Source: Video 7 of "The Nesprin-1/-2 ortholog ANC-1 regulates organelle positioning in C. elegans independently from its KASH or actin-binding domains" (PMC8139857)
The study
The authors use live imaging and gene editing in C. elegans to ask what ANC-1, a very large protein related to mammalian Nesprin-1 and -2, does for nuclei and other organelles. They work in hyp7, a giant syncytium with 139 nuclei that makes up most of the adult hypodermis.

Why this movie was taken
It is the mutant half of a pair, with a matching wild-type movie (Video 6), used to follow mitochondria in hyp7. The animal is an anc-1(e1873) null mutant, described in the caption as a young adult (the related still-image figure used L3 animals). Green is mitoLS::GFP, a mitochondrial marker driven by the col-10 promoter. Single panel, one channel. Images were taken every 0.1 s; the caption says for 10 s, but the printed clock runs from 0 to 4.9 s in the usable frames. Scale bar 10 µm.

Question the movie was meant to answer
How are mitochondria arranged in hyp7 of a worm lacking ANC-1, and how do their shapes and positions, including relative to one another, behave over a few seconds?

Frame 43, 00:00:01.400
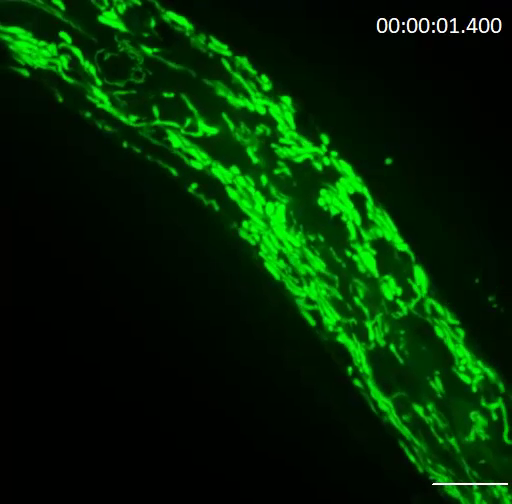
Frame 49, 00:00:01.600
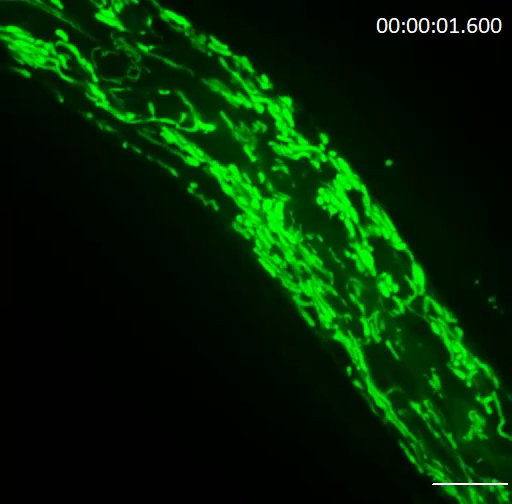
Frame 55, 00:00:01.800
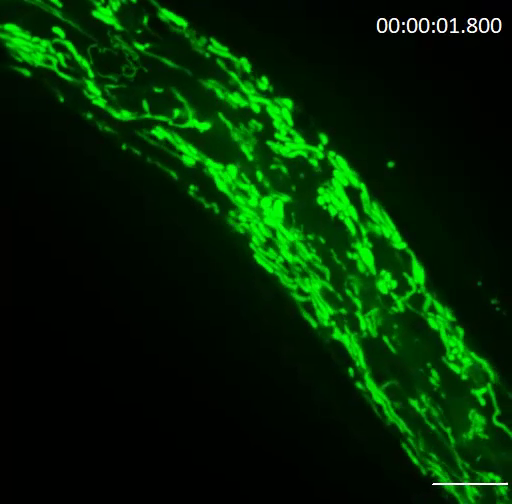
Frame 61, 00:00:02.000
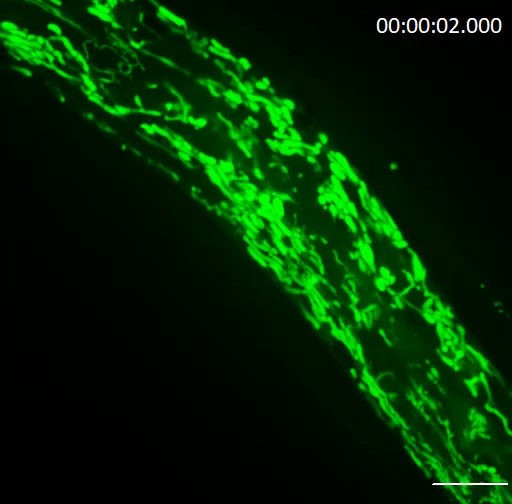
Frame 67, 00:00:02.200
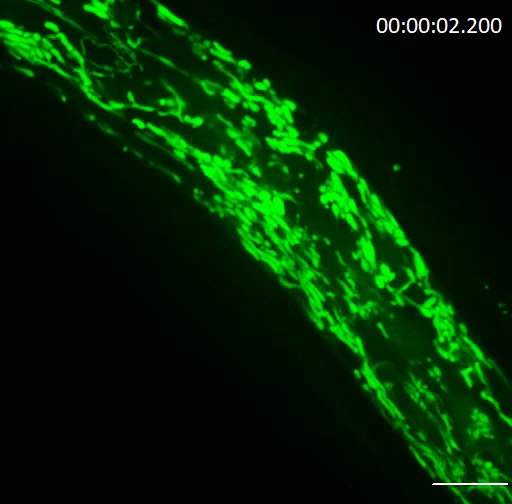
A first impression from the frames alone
Deformation is concentrated at narrow slip boundaries while each mitochondrial group moves nearly as a rigid body. Seen: the fork and angular hook travel more than 5 µm with their corners and branches still recognisable, although the irregular cluster a few microns away barely follows. Strain is small inside the group and large at its border. Inference: without ANC-1 the cytoplasm may break into weakly connected rafts, with slip planes between them, instead of becoming uniformly soft. That differs from simple loss of tethering of individual mitochondria. The alternative is two cells or two depth layers sliding past each other.

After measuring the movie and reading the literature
Mitochondrial groups slide past each other without ANC-1
In one worm lacking the giant protein ANC-1, a group of mitochondria in the skin tissue slid about 6 micrometres past a nearly still group about one micrometre away, one of five such places in that movie, but most of the tissue was also sheared and the movie cannot show whether the two groups share the same cytoplasm.

The deciding test cannot be run: one plane and one marker do not show whether the two groups share a cytoplasm. And the general form of the claim came out against it. The forked group is not rigid: its hook opens and its tubule's span shortens by a quarter. Shear fills the strip (median 0.65; only a tenth of neighbourhoods below 0.25) and its top fifth carries 49%, little above the 41-44% of smooth synthetic flow. Of six groups measured, the left stream does not move rigidly and the upper flank does so only roughly.

What survives is local. In frames 43-73 the fork core moved 6.4 µm and the cluster beside it 1.1 µm; their nearest tracked points, about 1 µm apart, parted by 6 µm, while principal strains inside each stayed between about -0.2 and +0.35. A profile shows the same jump, and a second at the left edge. Counting point pairs up to 1.5 µm apart that separate by more than 3 µm gives 33 of 1132, with five sites of at least three pairs; the fork/cluster border is the strongest. Two smooth warps gave none, though they carry less total shear, which favours slip. An imposed sharp step was recovered correctly but yielded few pairs, so counts near borders are low estimates. Five-site slip occurred in one of four windows; one later window had one site, two had none.

In other movies the same test found tight slip in the one other anc-1 movie measured (ER, two sites, one of two windows) and none in two wild-type movies. Wild-type mitochondria hardly moved, so they are a weak control; wild-type ER moved about 7 µm without slip, but is another organelle. That is one worm per genotype and marker. Loss of ANC-1 as cause, and bending as driver, are inferred.

Best reading: uneven flow of disconnected contents with tight slip at a few borders. Main rival: the cluster lies in another layer or cell, or on a nucleus; it keeps a patch of brighter haze with darker lanes beside it.

The paper already states that contents are disconnected and move in bulk flow, and plots relative motion of ER and droplets. For mitochondria it shows only static images and a score. I found no map of where strain sits there or in my searches of open papers. This is a modest refinement of a published conclusion.

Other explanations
1. Compartment or depth layer at this boundary (other cell, other layer, or cluster on a nucleus). For: the cluster keeps a patch of diffuse signal of about 55-60 grey levels with lanes of about 35-45 on both sides. Against: the haze may be out-of-focus light; four other sites would each need a boundary too. The deciding test, membrane and nuclear markers with a z-stack, cannot be run here. About 30%.
2. Smooth soft flow with stiff compact objects. For: top-20% share 0.49 against 0.44, graded middle slab. Against: tight slip 2.9% of pairs against 0% in two smooth warps; but those warps are smoothed from the real field and so contain less total shear (median 0.15-0.25 against 0.65), which makes this test lenient to slip. About 10% at this border; elsewhere as good as rafts.
3. Artefact (tracking, drift, repeated frames): under 1% for the fork/cluster slide. It is visible by eye, two patch sizes agree, and an imposed step is recovered to 0.1 µm. Some of the smaller sites could be mistracking: the imposed step also produced 6 stray sites with one or two pairs.

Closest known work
Nearest paper opened: PMC8139857 (source; passages and Figs 4, 8, 9). Same: this movie, organelles disconnected, fragments changing relative distance, bulk flow. Left as new: where the strain sits, i.e. tight slip at five sites in one window beside pervasive shear. PMC8139855 (Insight, opened in passages): repeats the cytoplasmic integrity model; nothing on slip. Only titles and abstract openings seen: PMC9721489 (ANC-1, mitochondria and axons), PMC4966953 (streaming flow fields in worm embryos, actively driven), PMC6862606 (viscoplastic wall slip, non-living). Starr and Han 2002, cited by the source for unanchored mitochondria, was not found in the searches and not read.

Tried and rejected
Stage drift: rejected by outside specks and opposite motion of neighbours. Repeated frames removed first. Patch-locking: two patch sizes agree, smooth warps give no tight slip, an imposed step is recovered. Generally rigid groups with strain only at borders: came out against. Same-marker wild type at equal strain: cannot be run, Video 6 moves only 0.3-0.6 µm; Video 1 (ER) used instead. Cell or layer border: cannot be tested with one plane and one marker. Checks (no output) and 24 (error) were rewritten.

